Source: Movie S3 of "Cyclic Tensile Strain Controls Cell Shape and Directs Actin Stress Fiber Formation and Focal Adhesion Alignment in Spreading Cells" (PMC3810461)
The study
The authors seed NIH3T3 mouse fibroblasts on elastic, fibronectin-coated PDMS membranes and film them as they attach and spread, with or without uniaxial cyclic stretching of the membrane (8% amplitude, 0.1 to 3 Hz), to test how stretching affects spreading, the actin cytoskeleton and cell-matrix adhesions.

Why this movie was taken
It is the static, non-stretched control (labelled "control") for a matching movie of a stretched cell. The cell is transiently double-transfected with LifeAct-GFP (green, filamentous actin) and mCherry-vinculin (red, cell-matrix adhesion sites); where both overlap the merged image looks yellow to orange. Single panel, live fluorescence, no drug. The movie opens with a title card; later frames carry a clock in minutes, reading 157 min in the last frame. Time zero in the study is cell seeding. The methods give images every 120 s over 180 min, but this file has only 29 frames, so the interval between frames is uncertain. No scale bar is visible in the frames supplied.

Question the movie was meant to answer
Without stretching, how do cell shape, actin structures, adhesion sites and protrusions change over time, and how are they arranged in the cell?

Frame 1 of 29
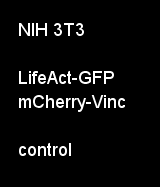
An NIH3T3 fibroblast put down on fibronectin binds the ligand through its integrins, and those bonds recruit talin, paxillin and vinculin into small adhesions that couple the matrix to actin. In spreading fibroblasts generally, Arp2/3-driven actin polymerization pushes the membrane outward as lamellipodia, and formins and bundling proteins build filopodia. Adhesions form beneath the advancing edge, and many dissolve. Those that bear myosin II tension can grow, because stretched talin exposes sites that bind vinculin, which reinforces the link to actin, while contractile filaments bundle into arcs and stress fibres.

Here LifeAct-GFP reports filamentous actin and mCherry-vinculin reports adhesion sites, so protrusion and anchorage can be followed together in one living cell. With the membrane held still, the only forces on the adhesions should be those the cell generates itself. The control therefore asks what shape, fibre orientation and adhesion pattern the fibroblast adopts with no imposed stretch axis, the baseline for judging the stretched cell.

This opening frame is a title card naming the cell line, both probes and the control condition. No cell is visible yet, so its degree of spreading and the state of its actin and adhesions remain unknown.

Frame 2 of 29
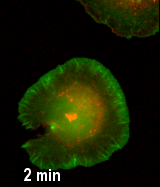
The fibroblast is already flattened and spreading in nearly every direction, driven by a broad ring of lamellipodium. LifeAct-GFP is concentrated in this rim, and short radial actin ribs run through it, probably bundles like microspikes embedded in a branched, Arp2/3-built network. With no dominant front and no clear stress fibres, the cell has not yet polarised or organised much long-range contractile actin. The exception is a deep cleft where the margin lags, perhaps because the membrane there failed to adhere or was locally pulled back; an actin-rich spot sits near its apex.

Vinculin is mostly diffuse in the thicker cell body, with scattered puncta and faint streaks beside the cleft, but few distinct plaques under the rim, consistent with adhesions that are small and immature. The large central clump is probably an mCherry-vinculin aggregate or vesicular material rather than an adhesion. The neighbouring cell carries more vinculin dots along its edge.

So much spreading by "2 min" suggests the clock starts with imaging, not seeding.

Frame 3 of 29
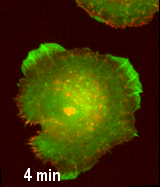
The fibroblast is switching from spreading all round to protruding in separate sectors. The continuous LifeAct-GFP rim has broken into strong lamellipodia on two upper shoulders and a smaller one at the lower edge, with coarser radial ribs that may be microspike bundles or small folds. Branched actin assembly has probably become local, with Rac activity a likely but unseen cause. The cell has still gained ground at several points, so spreading continues.

Between these lobes the margin has lost its dense actin band and carries short, outward-pointing vinculin streaks, clearest on both sides of the cleft. These are probably nascent and early focal adhesions taking up actomyosin tension and holding the edge where protrusion has paused. The cleft persists, but its apex now lies farther from the central clump, suggesting partial filling. The neighbour's edge also shows more vinculin sites, but the raised background means display scaling or focus may exaggerate the gain. Long stress fibres are still not evident.

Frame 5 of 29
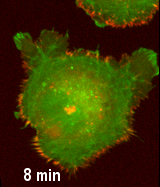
The fibroblast is now dividing its margin between a few exploring lobes and a long anchored edge. Both upper lamellipodia pushed well outward within 4 minutes, leaving thin, actin-poor sheet behind a narrowing LifeAct-GFP rim. The one farther from the cleft still has its rim. The other split: one half keeps dense actin, while its neighbour has lost most of it and gained small vinculin spots, as if polymerization stalled and new adhesions caught the edge. A vinculin-tipped actin bundle runs to the notch between the halves, probably resisting advance there.

The lower lamellipodium collapsed by 6 min, leaving a pointed corner with fine spikes, either retraction fibres or filopodia. Along the paused margin, vinculin streaks have become denser and more distinct, mostly pointing radially, while faint curved actin bundles appear just inside. Those arcs probably carry myosin II tension that strengthens the adhesions, though myosin is not labelled. The cleft is shallower because its lips drew back as its apex filled slightly.

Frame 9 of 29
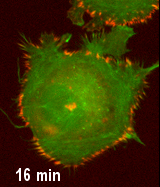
The fibroblast keeps testing its surroundings with short-lived lamellipodia while its anchored edge matures. Between the shoulders, a spike beside a vinculin site opened into an actin-rich fan by 10 min. Spreading sideways from a narrow neck, the fan met a lobe from the neighbour by 12 to 14 min. One half then broke into spikes as the other advanced to the neighbour's edge. Contact may have stalled part of it, but the upper-left shoulder lobe broke down into vinculin-bearing spikes with no cell near it, probably after branched assembly declined. The right shoulder lobe also narrowed to an actin cable, but it ran out of the field, so a contact there cannot be excluded.

Under the fan, vinculin plaques hardly moved but became brighter, fewer and thicker. Actomyosin probably drives this; in other cells adhesion growth needs some myosin activity and actin flow but does not scale with tension (PMC3726642). A long actin bundle crosses the cell near its lower edge from about 14 min, the first clear sign of long-range, probably contractile, organisation. A thin, curving process by the shallow cleft lengthened without edge retraction, so it is probably a filopodium rather than a retraction fibre.

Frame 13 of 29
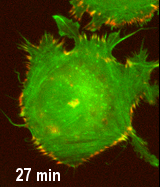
The fibroblast is turning a brief protrusion into lasting ground by building a new row of adhesions ahead of the old one. After reaching the neighbour, the fan's advancing half withdrew by 20 min, leaving a curved actin cable that is probably a retraction fibre; contact inhibition is plausible, but one event cannot show it. The spiky half held: vinculin gathered along its spikes, forming a row of radial streaks by 22 min, and the sheet between them had filled by 27 min. In rat fibroblasts spreading on fibronectin, adhesions on filopodial shafts likewise mature when a cycling lamellipodium overruns them and stops (PMC4167701). Vinculin plaques behind that row began to fade, probably disassembling as load moved forward. From the row's other end a new lobe budded at 20 min and by 27 min reached out as an actin-rich sheet clear of the neighbour.

Elsewhere, the right shoulder pushed out successive lamellipodia and widened, while a lower-corner spike became a small fan and then a long ribbon. The adhesions along the lower margin barely moved, and the bundle above them was joined by several parallel ones, consistent with sustained contraction. The neighbour's LifeAct-GFP also jumps at 27 min, so overall brightening and yellower adhesions probably reflect imaging or display settings.

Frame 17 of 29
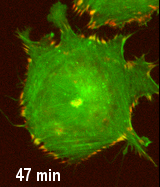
The fibroblast is consolidating the ground won by the fan and becoming more polygonal, with active corners joined by anchored, inward-curving edges. The new adhesion row stayed put as neighbouring streaks became fewer and thicker, while the vinculin plaques left behind faded gradually until almost gone by 47 min. Adhesions on the lower and left margins dimmed far less, so bleaching cannot explain this. It supports forward transfer of load, because old sites dissolve while new ones persist.

A small actin-rich lamellipodium reached the neighbour at 32 min and had broken into threads by 37 min, a second withdrawal after contact. Yet the left corner's fan, clear of the neighbour, also grew and collapsed, so contact is not required. The lobe beside the new row became a spiky stalk with vinculin streaks, then sent out another fan, perhaps using those adhesions as a base. The cable called a retraction fibre persisted as a faint distal thread, while its base now borders the cell as an arc, probably under tension. Below, parallel actin bundles stayed aligned between largely stationary adhesions, but no single front has emerged.

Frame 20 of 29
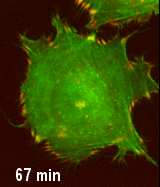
The fibroblast's outline is now set mostly by persistent adhesions and the actin between them, while protrusion is brief and confined to the corners. The upper-left fan collapsed by 52 min, yet vinculin streaks on its stalk persisted and the stalk's flank broadened into a wedge by 67 min. This supports the idea that adhesions left by a failed fan can serve as a base for gaining ground. Another protrusion ran along the upper-right cable at 52 to 57 min and had thinned to a fibre by 67 min.

The lower-right corner made a rounded lobe at 57 min that became a branched, spiky sheet, leaving older vinculin streaks inside the new edge. Beside it, a thick actin bundle now follows the inward-curving side, probably bearing myosin tension between adhesions, while the parallel bundles along the lower margin look less distinct. On the upper margin, neighbouring plaques were replaced by one broad, actin-rich plaque, perhaps by merging.

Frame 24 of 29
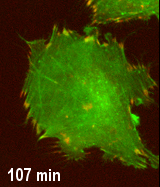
The fibroblast is shifting its balance toward one corner and beginning to elongate, an early hint of polarity that falls short of a settled front. The lower-right spiky sheet filled into a broad lamellipodium by 77 min, then partly withdrew. Its ground held, as vinculin streaks formed near the new edge and parallel actin bundles ran into the corner. The vinculin-rich bundle at its base faded steadily, again as expected if load moves forward. The outline, nearly as wide as long at 67 min, is about 1.3 times longer than wide by 107 min, stretched toward this corner.

The adjoining lower margin retracted, losing its parallel bundles and leaving vinculin streaks on thin fibres outside the body, so these adhesions outlasted the sheet. The upper-right shoulder also drew back. The nucleus, a round vinculin-poor disc, and the clump beside it moved toward the growing side, continuing a slow drift that began before the corner gained lasting ground, so traction there is probably not its only cause.

On the opposite side, straight actin bundles, probably stress fibres, appeared in differing directions. A compact actin-rich lobe sat against the neighbour's tip from 77 to 97 min, so contact does not always clear a protrusion. Another arose in the right-hand concavity by 107 min; without vinculin, it could be a ruffle or a new protrusion.

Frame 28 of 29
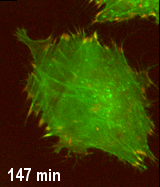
The fibroblast gains ground along its lower right flank while its left flank gives way, strengthening the hint of polarity. The compact actin-rich lobe in the right-hand concavity opened into a ruffling sheet by 117 min. Vinculin streaks appeared near its front by 127 min and remained as the hollow filled to a nearly straight edge. The old edge cable and its vinculin sites became internal and faded, another forward transfer of load. The gain is local: the shoulder above it kept withdrawing, leaving spikes and thin fibres, and the whole footprint shrank slightly.

Along the lower left, vinculin-bearing edge sites now sit further inward, and the nucleus and central clump have shifted toward the growing side. Adhesions there probably slide or turn over under rear tension. Loss on the left and gain at the lower right leave the cell about 1.4 times longer than wide. Long actin bundles, probably stress fibres, have become clearer from the left margin into the body and toward the lower-right corner. Several roughly follow the cell's new long axis, but others follow the left margin. Fans near the neighbour and at the upper-left tip still collapsed into spikes within 10 to 20 minutes.

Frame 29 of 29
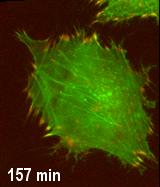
The fibroblast is consolidating the actin bundles in its interior. Since 147 min, faint diagonal fibres have become a clearer set of near-parallel bundles running from the left side toward the lower-right flank, roughly along the cell's long axis. One now ends in a vinculin streak where only a faint trace lay before, suggesting a stress fibre anchored to the matrix beneath the body. Myosin tension probably aligns such bundles. The cell's edge and the neighbour did not sharpen appreciably in the same frame, so a general focus change is unlikely, though a small tilt is possible.

Most edge plaques stayed put while protrusions around them changed: the upper-left fan thinned to spikes, the lower-right tip frayed beyond its anchored vinculin streaks, and a small actin-rich lobe appeared on the right flank.

Without stretch, this cell ends broad and polygonal but moderately elongated, about 1.4 times longer than wide, with peripheral adhesions pointing mostly outward and brief protrusions on several sides. The interior bundles strengthen the hint of polarity, but fibres along the left margin keep another direction, so one shared axis has not been reached.

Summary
A fibroblast spreads by pushing thin actin sheets outward, and it keeps ground where adhesions couple actin to the matrix. At 2 min LifeAct-GFP formed a nearly continuous lamellipodial rim, with few distinct vinculin sites. By 8 min protrusion was confined to a few lobes, while dense, mostly radial vinculin streaks held the paused edges; most of the footprint had been gained by then. From 10 to 27 min a fan pushed toward the neighbour; part withdrew, but a new adhesion row held the rest. Vinculin plaques behind that row were almost gone by 47 min, suggesting that load had moved forward.

From about 52 min anchored, often inward-curving edges joined active corners. By 107 min the lower-right corner had gained ground and the lower margin had retracted. The right-hand hollow then filled by 147 min as left-side adhesion sites shifted inward and the upper-right shoulder withdrew. The footprint shrank by about a tenth from 52 to 157 min. The nucleus drifted slowly toward the growing side from about 20 min. By 157 min long diagonal bundles, probably myosin-tensed stress fibres, crossed the body. Myosin, Rac and tension were not measured.

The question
The movie answers this partly. Without stretch, this cell goes from rounded and spreading nearly all round (frame 2) to broad and polygonal (frame 20), then elongates moderately, from nearly as wide as long at 67 min to about 1.4 times longer than wide by 147 min. Polarity remains incomplete. Actin changes from a rim to local lamellipodia, spikes and arcs (frames 3–13), with parallel bundles near the lower edge from 14 to 57 min, then to long interior bundles without one shared axis (frames 24–29). On a scale from 0 (random) to 1 (parallel), interior fibre alignment ends near 0.3, against nearly 0.8 in the matching stretched cell. Adhesions stay mainly peripheral and mostly outward-pointing, becoming fewer and thicker in places (frames 5–17). Protrusions keep forming and collapsing.

The limits are one main cell, seen after spreading had begun, with a neighbour touching it and its right side running out of the field at times. Frames become sparser, from 2 to 10 min apart, so late protrusion rates are unreliable.

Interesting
1. Some protrusions became lasting ground where vinculin streaks formed in them, and older plaques behind then faded (20–47 min, 117–147 min). In the first case the old plaques faded far more than other edge adhesions, so bleaching is not the reason. Adhesions may act as a ratchet. I am fairly sure of the sequence, less of the cause. Track many protrusions, image traction, and locally release adhesions by optogenetics.

2. Two fans withdrew after touching the neighbour (by 20 and 37 min), possibly contact inhibition of locomotion. My confidence is low, because free fans also collapsed, part of the first held, and a later lobe sat at the neighbour's tip in each frame from 77 to 97 min. Compare lifetimes of touching and free fans, with and without blocking cadherin or Eph signalling.

3. Elongation began before the interior diagonal bundles sharpened (147–157 min), one ending at a vinculin streak, and the bundles lie close to the long axis. Unequal protrusion and retraction may therefore align fibres before full polarity. My confidence is moderate; the cell's edge and the neighbour did not sharpen appreciably with them, but one focal plane cannot exclude a tilt. Image z-stacks with labelled myosin for longer, with and without blebbistatin, and measure fibre angle against displacement.

